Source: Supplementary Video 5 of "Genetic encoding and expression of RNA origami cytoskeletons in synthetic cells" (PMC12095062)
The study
The authors build synthetic cells without living cells. Giant unilamellar lipid vesicles (GUVs) are loaded with a DNA template, T7 RNA polymerase and α-haemolysin pores. Nucleotides (rNTPs) and salts fed from outside enter through the pores, so that RNA designed to fold into origami tiles can be transcribed inside.

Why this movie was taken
It follows one GUV over time after rNTPs were added (4 mM in the related set-up), at 37 °C. The tile is most likely the one called iSpi, which carries an iSpinach aptamer; the caption does not name it. Single-panel confocal time-lapse. Orange: the dye DFHBI-1T, which fluoresces when bound to iSpinach and so reports RNA. Blue (may look cyan or whitish in the overlay): the vesicle membrane, labelled with DiD. Parts of neighbouring vesicles are also in view. The printed clock reads 02:00 to 04:15, taken as hours:minutes since rNTP addition; 136 frames, so about 1 min apart. Scale bar 5 µm.

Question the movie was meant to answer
Does the RNA signal inside the vesicle change in amount, distribution or form over this period, and if so when and where?

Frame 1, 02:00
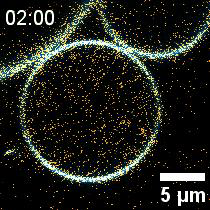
The system is a synthetic cell: a lipid vesicle about 15 µm across that encloses a DNA template and T7 RNA polymerase, with α-haemolysin pores as its supply route. Nucleotides from outside pass through these roughly 1.5 nm pores, while polymerase, template and long folded RNA are too bulky to leave easily, so product should build up inside. The polymerase copies the template, and the RNA is designed to fold as it emerges into an origami tile, probably iSpi. Its iSpinach aptamer holds DFHBI-1T rigid and makes it fluoresce, so the signal reports folded aptamer rather than all RNA. The experiment asks whether this RNA stays dissolved, gathers at the membrane or assembles into larger structures.

Two hours after feeding, the vesicle is intact and round, pressed against two neighbours, with a continuous DiD-labelled membrane. RNA signal is weak and scattered through the lumen, though denser than in the surrounding solution, which fits a modest pool of mostly dispersed transcripts. A few small clusters lie toward the lower right side, one close to the membrane; they may be early assemblies or only noise. Signal overlapping the membrane could be bound RNA, but dye in the lipid or channel bleed-through would look the same.

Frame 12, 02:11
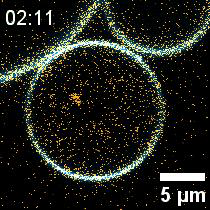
Some of the folded RNA is now in discrete assemblies that drift freely through the lumen. A compact aptamer-positive cluster, roughly 1 µm across, appears beneath the upper right membrane at 02:02, deeper in the upper lumen at 02:04 and left of centre at 02:11, with only looser patches at 02:07 and none distinct at 02:06 or 02:09. A micron-sized particle in dilute solution can diffuse across this vesicle within a minute, so these are probably one or a few assemblies crossing the thin optical section rather than clusters forming and dissolving; single-plane images cannot tell how many. This makes the 02:00 clusters more likely to be real.

The dispersed RNA signal shows no clear rise, and the membrane stays intact with no lasting RNA patch on it. The clusters may be tiles associating with one another, but misfolded RNA aggregates or RNA caught on magnesium pyrophosphate, a transcription by-product, would look similar.

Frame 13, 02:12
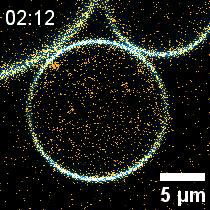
The RNA assembly is still moving, and the vesicle keeps it inside. The compact aptamer-positive cluster left of centre at 02:11 is gone from that spot, and a similar, smaller one now lies just under the membrane, near the contact with the left neighbour. If it is the same object, it moved about 4 µm in a minute, well within the reach of free diffusion for a micron-sized particle, though it could equally be a second one entering the optical section. Being beside the membrane for one frame does not show binding; staying there would.

Several fainter patches also appear in the upper lumen, perhaps smaller or out-of-focus assemblies, but they barely exceed the noise. The dispersed RNA signal has not clearly risen, so new synthesis cannot be read from this step. The right neighbour's outline reaches closer, but the vesicle's own cross-section widens by almost 2% and the left neighbour's outline recedes in the same minute, so the focal plane has probably shifted slightly rather than the vesicles having pushed together. Both membranes remain intact, with no sign of fusion.

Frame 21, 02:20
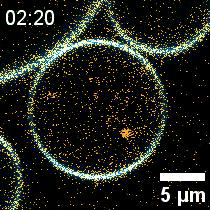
The folded RNA is still in mobile assemblies, and they do not settle on the membrane. The aptamer-positive cluster beside the left contact has left by 02:13, so that was no stable binding. A compact cluster then lies by the left membrane at 02:17, under the top membrane at 02:19 and in the lower right lumen at 02:20. If the last two are one object, it moved about 8 µm in a minute, still plausible for free diffusion of a micron-sized particle. At 02:13 no cluster is distinct, as expected if they wander out of the optical section.

Two separate patches at 02:15, and a fainter one opposite the main cluster at 02:20, suggest more than one assembly. The 02:20 cluster is the brightest so far. It may be gaining RNA by adding tiles or merging, but sharper focus could explain it. The dispersed RNA shows no clear rise or loss, so one cannot yet say that the clusters draw it down.

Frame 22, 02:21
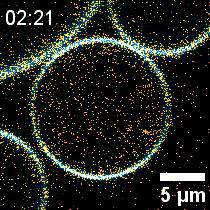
The RNA assembly is still wandering, and its sudden dimming suggests that its brightness at 02:20 owed much to focus. The compact aptamer-positive cluster has left its place in the lower right lumen, and only a smaller, fainter patch remains, about 2 µm nearer the right membrane. If this is the same object, it has probably drifted partly out of the optical section; it could also be a different, smaller assembly. The fainter patch on the opposite side is gone too. Dissolution is possible, but the dispersed RNA signal does not visibly rise, though release from one small cluster could be too dilute to detect. So 02:20 is weak evidence for growth.

The lower left neighbour now reaches about 2.5 µm closer to the vesicle, leaving a narrow gap. The two DiD-labelled membranes stay separate and the vesicle stays round, so this is most simply loose vesicles drifting, with no sign of fusion or of RNA deforming the membrane.

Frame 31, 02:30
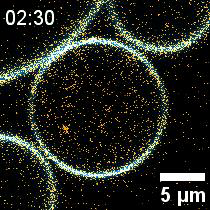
The vesicle now clearly holds more than one RNA assembly. At 02:24 two bright aptamer-positive clusters lie about 5.5 µm apart in its right half, the upper one elongated and about 2 µm long, with a fainter patch near the left membrane. This firms up the earlier hint of several assemblies.

The upper one is the longest cluster so far, but neither holds clearly more aptamer signal than the single cluster of 02:20, so growth is not shown. The elongated one may be two joined clusters, or one that moved during the scan. One compact cluster is still in the right half at 02:25. By 02:26 none of these is recognisable, with only faint patches and a short streak under the upper left membrane, and 02:28 shows none distinct. At 02:30 a single cluster of about 1 µm sits in the lower left lumen. Drift through the optical section still explains this best, and the dispersed RNA shows no clear rise.

The lower left neighbour has closed the gap, touching the vesicle from 02:24 on. Their membranes still diverge on either side of the contact, so this looks like adhesion or crowding, not fusion.

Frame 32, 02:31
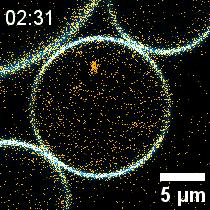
The RNA assemblies remain mobile and enclosed. The compact aptamer-positive cluster in the lower left lumen is gone, and a larger one, about 1 by 1.5 µm, now lies in the upper lumen, nearly 3 µm below the membrane. If it is the same object, it moved about 7.5 µm in a minute, which free diffusion allows. It could equally be one of the larger clusters seen at 02:24 returning to the optical section, so its size does not show growth within this minute. Two faint patches, one nearby and one in the right half, may be other assemblies out of focus. The dispersed RNA signal is not clearly different.

The DiD-labelled membranes of the vesicle and its upper left neighbour now look separate over much of their contact, which shows two bilayers still lie side by side, not fused. The vesicle's own cross-section widens by about 2% in the same minute, so a small change in focal plane, cutting the contact at another height, explains this better than real peeling. The vesicle stays round and intact.

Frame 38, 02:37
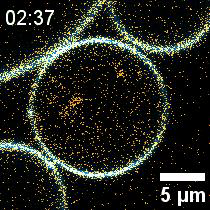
The vesicle now holds a mixed population of RNA assemblies, probably several of different sizes. At 02:35 an elongated aptamer-positive cluster nearly 2 µm long lies in the left lumen, with smaller patches beside it and another near the centre. At 02:37 two clusters sit about 6 µm apart: a small compact one in the upper right and a looser one left of centre, trailing toward the lower left over about 2.5 µm. This loose shape could be a chain of associating tiles or neighbouring aggregates, but defocus or motion during the scan could also spread the signal.

Two patches beside the left and right membranes at 02:33 are gone by 02:34, when no cluster is distinct, so membrane binding still lacks support. Large clusters recur more often than in the first minutes, hinting at progressive assembly, yet the dispersed RNA shows no clear change.

The upper left neighbour lies flush against the vesicle again, while the vesicle's own cross-section has narrowed, so this too is probably the focal plane changing height rather than a renewed push. The membrane stays intact.

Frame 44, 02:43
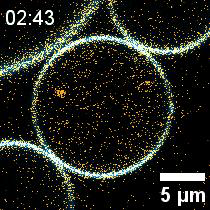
The vesicle now holds at least three sizeable RNA assemblies. At 02:42, the strongest showing so far, an aptamer-positive cluster about 3 µm long lies under the upper right membrane, a bright one with a trailing tail sits near the centre, and a smaller one lies to its left. Only faint patches were in view at 02:41, so existing assemblies probably drifted into the optical section rather than forming within a minute. Their extended, loose shapes fit tiles linking into larger networks, though aggregates or motion during the scan remain possible.

From 02:38 to 02:40 a cluster in the right half shifts only about 2 µm per minute, perhaps one object moving more slowly than free diffusion predicts, or different ones passing through. By 02:43 a compact cluster of about 1 µm remains on the left and a faint one on the right. Larger assemblies increasingly support progressive assembly, but the dispersed RNA signal is not clearly changed, and none stays on the membrane, which remains intact.

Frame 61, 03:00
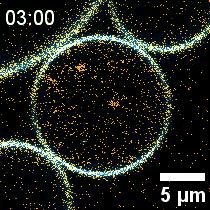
The vesicle carries more clustered RNA than before, in several separate assemblies. Over these minutes the clusters hold on average about one and a half times the aptamer signal per frame of the preceding six, mostly because large ones are in view more often rather than because any one is much bigger than at 02:42. A dense cluster about 2 µm long lies under the upper right membrane at 02:51. At 02:52 three lie within about 3 µm of one another in the lower right lumen, perhaps parts of one loose network joined outside the optical section, or separate assemblies passing close by. A broad one is beneath the top membrane at 02:53, and only faint patches remain at 02:54, as expected if they wander through the thin section.

At 02:57 a dense cluster with a tail sits in the lower left lumen, and at 02:58 a narrow rod about 2.5 µm long lies in the lower lumen. Such a shape fits tiles joined into a filament or bundle, though a sheet seen edge-on would look the same. By 03:00 three modest clusters are spread across the upper left and centre. Individual objects cannot be followed from minute to minute.

No cluster stays at the membrane, the dispersed RNA shows no clear change, and all three neighbours keep contact without fusion.

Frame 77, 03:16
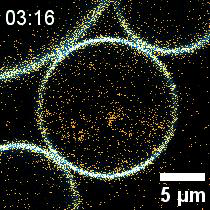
The vesicle forms its broadest RNA assembly so far, then shows mostly small or loose ones. At 03:03 three well-separated aptamer-positive clusters are in view, the densest, about 2 µm long with its tail, near the lower left membrane. No cluster is there at 03:04, and a smaller one lies within about 1 µm of the same place at 03:05, more likely another visit than a sustained stay. At 03:06 a loose, irregular body about 2.8 by 2.2 µm fills part of the lower left lumen, with two small clusters elsewhere. Its open outline fits a tile network or bundle, or several aggregates in contact.

None is distinct at 03:07. Two loose patches lie under the upper left membrane at 03:08, two compact clusters at 03:10, none at 03:11 and one on the right at 03:13, as expected for assemblies crossing the optical section. By 03:16 a loose patch near the centre and fainter ones on both sides form a broad band, while the upper lumen is sparser. This could be a diffuse network or several defocused assemblies; one frame cannot show a lasting redistribution. The 03:06 body adds support for continued assembly, but the average amount of clustered signal is no higher than in the previous interval.

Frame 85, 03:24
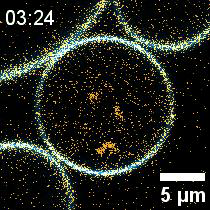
The RNA assemblies become larger, denser and more constantly in view. From 03:17 to 03:21 every frame holds an aptamer-positive cluster about 2 to 3 µm long, whereas distinct clusters were often absent in the first half hour, and the clustered signal per frame is about twice that of the preceding quarter hour. The body lies in the lower right lumen at 03:17, a little nearer the centre at 03:18, beside the left membrane at 03:19, about 2 µm below there at 03:20 and near the centre, looser, at 03:21. This may be one large assembly wandering, or several in turn.

At 03:23 a bent cluster about 3 µm long appears in the lower lumen, and at 03:24 a similar arc, about 2.6 µm long, lies some 2 µm away in a different orientation. If it is one object that turned, its parts are physically linked, as in a tile network or filament bundle, though an irregular aggregate would also fit. Two smaller clusters lie above it.

The broad band of 03:16 was gone by 03:17, so it was no lasting redistribution. Progressive assembly gains support, while the dispersed RNA shows no clear depletion and no cluster stays at the intact membrane. The vesicle's outline narrows by about 2% between 03:23 and 03:24 as the neighbours' outlines shift too, which points to a changed focal plane, not shrinkage.

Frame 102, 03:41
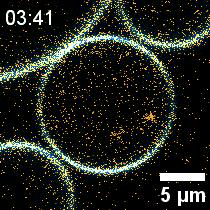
The RNA assemblies reach their greatest length so far, and bent, chain-like shapes recur. At 03:27 an arched aptamer-positive cluster about 3 µm long lies in the lower lumen. It resembles the 03:24 arc, but 03:25 and 03:26 show only a compact cluster in the upper half, so it cannot be called the same object. Two clusters of about 2.4 µm are in view at 03:28. A thin, curved one lies in the lower right lumen at 03:32, and at 03:33 an elongated, lumpy body about 3.7 µm long runs along the upper right with a compact one nearby. At 03:40 a bright, bent body nearly 3 µm long lies in the upper lumen. These shapes fit RNA tiles linked into strands or bundles, but a loose aggregate, or a sheet cut edge-on, would also fit.

Several assemblies share the section at 03:30 and 03:34, and 03:31 shows none, so the material has not merged into one body. By 03:41 a modest cluster and a fainter patch lie about 4 µm apart on the right. The dispersed RNA is not clearly depleted.

From about 03:28 narrow gaps stay visible to the right and lower left neighbours. As the vesicle's section is also slightly smaller, the optical section probably cuts these contacts at another height. Bright DiD spots on the membrane at 03:27 and 03:38 are probably passing lipid particles, not RNA binding.

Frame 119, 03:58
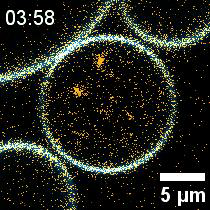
The RNA assemblies often appear as rods and two-lobed bodies, which suggests that some are held together in small groups, though not necessarily permanently. At 03:44 a straight aptamer-positive rod about 2.7 µm long and under 1 µm wide lies just below centre; it could be a linear tile assembly or bundle, or a sheet seen edge-on. At 03:48 three bodies of about 2 µm are in one section, two of them about 2 µm apart in the lower left, the most clustered signal in this interval.

From 03:49 to 03:51 a cluster lies near the lower right membrane, then as two lobes about 1.6 µm apart against the bottom membrane, then back on the lower right. It is in a different place each time and gone by 03:52, so nothing shows attachment. A two-lobed body is in the upper lumen at 03:54, and a similar one lies about 1.6 µm away at 03:55 with its lobes lying in another direction. This is the best hint here of one linked object that turned as it drifted, though one-minute sampling cannot prove identity.

By 03:58 two clusters lie about 4 µm apart. The pair may have separated, implying weak contacts, or these may be other assemblies. Overall size has not clearly increased, the dispersed RNA shows no clear depletion, and the vesicle remains intact.

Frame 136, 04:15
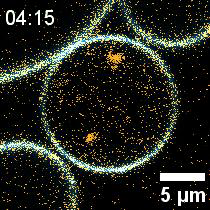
The RNA assemblies end the movie larger and more constantly present than at any earlier time. From 03:59 to 04:04 the section holds little except a body about 3 µm long near the centre at 04:01. From 04:05 on, every one of the last eleven frames contains a large aptamer-positive cluster. Two are in view at 04:05, an L-shaped one about 3 µm across lies in the upper left at 04:06, an irregular, lobed one of about 3.0 by 2.4 µm under the top membrane at 04:08, a tapering one about 3.7 µm long on the right at 04:11 and a dense one of about 3.4 by 2.2 µm in the upper lumen at 04:12. The bodies of 04:08 and 04:12 hold the most clustered signal of the movie. Their open, branching outlines fit tiles or smaller assemblies joining into a network or bundle, though motion during the scan may distort them.

At 04:15 a cluster over 2 µm across and a smaller compact one lie far apart, so assembly has not produced a single body. Over the whole period, RNA shifts toward larger, mobile, irregular clusters in the lumen: their average signal per frame is about eight times higher at the end than at the start. The dispersed RNA stays nearly constant, so the clusters probably grow mostly from newly made RNA rather than by using up the dissolved pool. The intact membrane gains no lasting RNA coat.

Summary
This synthetic cell makes its own structural RNA. α-haemolysin pores let fed nucleotides into the vesicle, T7 polymerase copies the enclosed template, and the RNA probably folds into iSpi tiles whose aptamer makes DFHBI-1T fluoresce. At 02:00 the aptamer signal was weak and mostly dispersed, with only a doubtful small cluster. From 02:02 compact clusters about 1 µm across moved through the optical section, often leaving it empty. Two were clearly present by 02:24, and extended shapes up to about 3 µm appeared by 02:42. The clustered signal per frame rose through the first hour, stayed roughly level with swings from about 02:51 to 03:58, including a burst of large bodies at 03:17 to 03:24, then rose again. From 04:05 to the end every frame held a large body, the broadest about 3 by 2.4 µm (04:08) and 3.4 by 2.2 µm (04:12). Tiles or small assemblies probably joined gradually while the lumen stayed fluid enough for them to move. The membrane stayed closed, gained no lasting RNA coat and did not fuse with its neighbours.

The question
Yes for form and distribution, and partly for amount. RNA goes from mostly dispersed to large irregular clusters in the lumen: their share of the signal in the section rises from about 2% in the first 17 minutes to about 19% in the last 17, and the largest cluster grows from about 1 to 1.5 µm long to 3 to 4 µm. Single frames vary widely because objects cross the thin section, so the trend shows only over many frames. Positions change from one minute to the next with no preferred site, and stays near the membrane are brief. Total aptamer signal in the lumen rises by about 11% between the first and last half hour while the surrounding solution stays constant; the dispersed part is flat or slightly lower. The gain is thus in clusters. It fits continued synthesis feeding assembly, but one section cannot count the whole RNA, and dense clusters are undercounted because their signal saturates. The movie itself does not show whether clusters are ordered tile assemblies or aggregates.

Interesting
First, the assemblies stay irregular, bent or branched and do not collapse into one round body, so they are probably solid or gel-like, not liquid droplets. Two other movies of this study, taken after 6 h, show branched, filamentous RNA nanotube networks roughly 7 and 12 µm long moving inside vesicles, so these clusters may be early bundles of the same kind. In other work, three-helix RNA tiles joined by kissing loops also formed disordered networks hundreds of nanometres in size (PMC6523889). I am moderately sure. Bleaching recovery, fast volumetric imaging and tiles with mutated linking loops would test this.

Second, the visible lumens of the three neighbours carry dispersed signal, at roughly 60 to 80% of this vesicle's level, but show no cluster in any frame, where about a hundred would be expected at this vesicle's rate. Vesicles may differ in template, polymerase or pore content, and assembly may need a threshold RNA concentration. Confidence is moderate, because only parts of the neighbours are seen. Imaging many whole vesicles with labelled template and a pore-permeability dye would test it.

Third, the vesicle's outline looks about 4% narrower at the end, but this is weak evidence for water loss. Its width changes together with the outlines of its neighbours from frame to frame, and a step of about 2% falls at 03:24, so a change in focal plane is the likelier cause. The same applies to most of the apparent peeling and pressing of neighbours. Z-stacks with an inert enclosed volume dye would settle it.

